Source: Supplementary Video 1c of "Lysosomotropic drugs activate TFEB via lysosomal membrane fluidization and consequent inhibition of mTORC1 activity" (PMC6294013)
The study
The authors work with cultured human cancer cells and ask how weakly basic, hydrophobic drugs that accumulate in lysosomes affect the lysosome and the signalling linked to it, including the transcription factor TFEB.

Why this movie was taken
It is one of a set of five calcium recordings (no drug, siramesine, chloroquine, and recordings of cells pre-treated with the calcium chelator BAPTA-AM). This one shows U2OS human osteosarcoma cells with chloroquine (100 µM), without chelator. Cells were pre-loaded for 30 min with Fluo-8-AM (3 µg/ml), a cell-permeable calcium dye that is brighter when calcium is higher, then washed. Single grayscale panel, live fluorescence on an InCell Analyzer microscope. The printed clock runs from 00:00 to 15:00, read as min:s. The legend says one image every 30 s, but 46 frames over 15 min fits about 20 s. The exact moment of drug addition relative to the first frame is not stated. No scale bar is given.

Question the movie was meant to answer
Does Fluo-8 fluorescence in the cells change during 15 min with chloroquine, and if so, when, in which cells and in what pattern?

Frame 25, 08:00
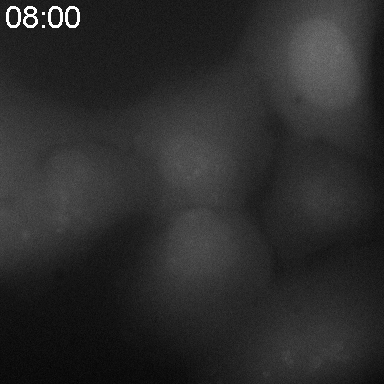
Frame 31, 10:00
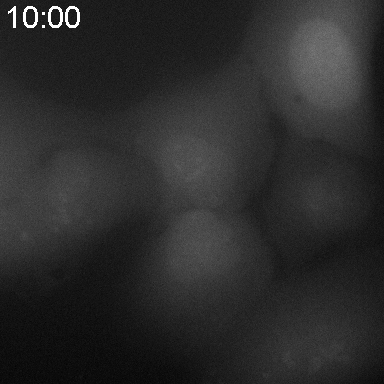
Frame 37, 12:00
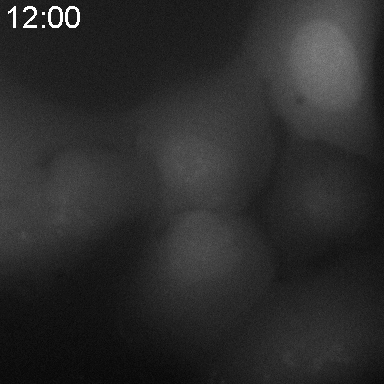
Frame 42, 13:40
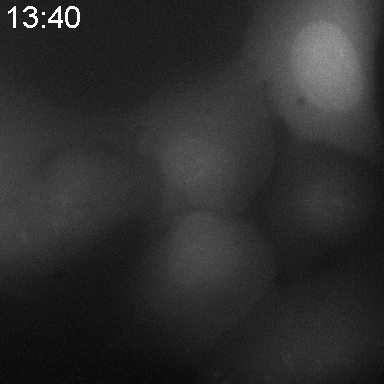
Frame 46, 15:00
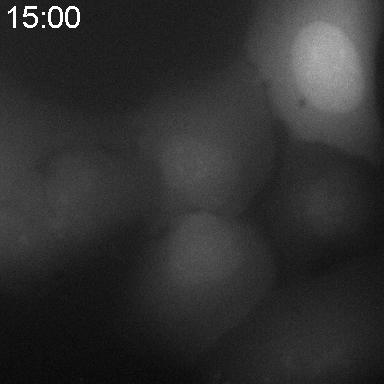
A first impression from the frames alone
One cell makes a late, accelerating, unrecovered Fluo-8 rise. Nucleus and cytoplasm climb together from about 11:00, fastest after 13:20, and reach about 1.8 and 2 times their start without falling back. The neighbours stay near baseline or dim. A curve that quickens over minutes is unlike a typical spike from stores. It suggests a leak or influx that grows, or clearance that progressively fails. If chloroquine causes it, the response may be a threshold event in individual cells after a delay, not a graded population response. A cell already failing, or dye unmasking by rising cytosolic pH, could look the same.

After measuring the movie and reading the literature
One cell's calcium dye brightens late, faster
In a field of cancer cells given chloroquine, one of six measured cells nearly doubled its calcium-dye brightness in 15 minutes, mostly in the last four, most likely a calcium rise cut off by the end of the recording; too few cells were filmed to say that the drug caused it.

What cannot be shown comes first. The event is in 1 of 6 cells in the only chloroquine field, and a related one is in 1 of 6 siramesine cells, against 0 of 5 without drug and 0 of 11 after BAPTA. By chance alone, two events would miss the five no-drug cells about half the time. There is no drug-addition time, death dye, pH sensor or longer recording. Drug causation, a single-cell threshold and a lysosomal source are therefore untested.

What is seen is firm. With the nucleus tracked and the background removed, the upper-right cell's nuclear Fluo-8 is 1.12 times the first frame at 11:00 and 1.83 times at 15:00; its cytoplasm reaches 2.04. The slope goes from about 2% of baseline per minute to 10% and then 26%. The other five cells end between 0.57 and 1.12. The nuclear outline and sharpness are stable and nothing saturates.

Several measurements soften the first reading. Frame 33 is dim across the field, so onset lies anywhere from about 10 to 12 min. The climb is stepwise and its last two steps are small, so it may be levelling off. The cytoplasm had crept up by a quarter already by 8 min.

The siramesine cell is the useful comparison: it ramps for about four minutes, jumps to 2.4 times baseline at 13:20, falls part of the way within 20-40 seconds and climbs again. So a quickening curve need not mean a growing leak or failing clearance. The largest four-frame rises are 0.50 (chloroquine) and 1.0 (siramesine), against 0.20, 0.11 and 0.22 in the other three fields, but that compares five fields and not many cells. The no-drug field is not quiet: one cell loses half its signal, a retracting one gains 25%, and some blocks end 1.7 times brighter. A spontaneous or light-driven rise, or a cell beginning to fail, remains possible, though there is no blebbing.

The paper cites this movie as showing 'rapid transient pulse increases' abolished by BAPTA, but plots no trace and counts no cells in the figures and supplements that I viewed. The wording fits this cell poorly within the record. Lagged responses that differ between cells are known for lysosome-disrupting dipeptides, and alkalinising bases can give a sustained rise through store depletion and influx. What is left as new is one cell's time course. I rate it real, ordinary in kind and modest.

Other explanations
1. Spontaneous or light-driven calcium event unrelated to drug: about 25%. For: 0 of 5 no-drug cells cannot exclude a rate of 1 in 6; the no-drug cells do change slowly (bottom-left falls from 1.0 to 0.52, right rises to 1.25); both drug-field events come late, when light dose is greatest. Against: no fast rise above 0.3 F0 in the no-drug field. 2. Sustained overload, failed clearance or an injured cell: about 18%. For: no recovery by 15:00. Against: no blebbing, rounding or dye loss; last steps are smaller. Not excluded; no death dye. 3. Dye brightening from pH, unmasking or late ester cleavage: about 8%. Against: one cell only, stepwise, neighbours flat or dimming. Not testable here. 4. Cell thickening/retraction, focus or display scaling: about 4%. It fits the visibly retracting no-drug cell and part of the early cytoplasmic creep, but not the late phase, where nuclear outline and sharpness are stable and no field-wide gain occurs.

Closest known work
Nearest opened: PMC6294013 (source, passages): the same movie described as rapid transient drug-evoked pulses; left over is only the single cell's slow-then-fast course without return in the record. PMC7860125 (opened, passages): GPN and LLOMe evoke large transient cytosolic calcium rises after a noticeable lag, individual cells differing, often oscillating; same in delay and cell-to-cell difference, differs in agent and in returning near base. PMC7972315 (opened, passages): GPN calcium signals with a characteristic delay, slower than the pH rise; not chloroquine; NH4Cl raises pH without calcium. PMC3288054 (opened, passages): alkalinising bases inhibit SERCA, deplete ER and give sustained store-operated influx; a known route to a non-recovering rise, different compounds. PMC9989825 (opened, passages): cationic amphiphilic drugs give early lysosomal calcium release via P2RX4, before membrane permeabilisation; differs in being early. PMC5442594 (abstract only): chloroquine inhibits calcium influx in B cells, the opposite direction. Nine searches found no description of a late accelerating chloroquine-evoked single-cell rise; the search covers titles and abstracts only.

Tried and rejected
Focus drift, stage drift, saturation, display auto-scaling and nuclear shrinkage: rejected by tracking. Exact onset at 11:00: sharper than the data allow. Spill of light from the bright cell: the tested regions below it are flat; the one to its lower left rose only from 26.7 to 29.9 grey levels. Exponential runaway: not better than a quadratic onset, and final steps slow. Block screen as statistical support for drug causation: dropped, because the blocks belong to one or two cells. Drug against control by cell count: tried, not distinguishable. Background rises steadily in the movies, so key values are background-subtracted; one corner of the siramesine+BAPTA movie about doubles before subtraction, which I treat as background.

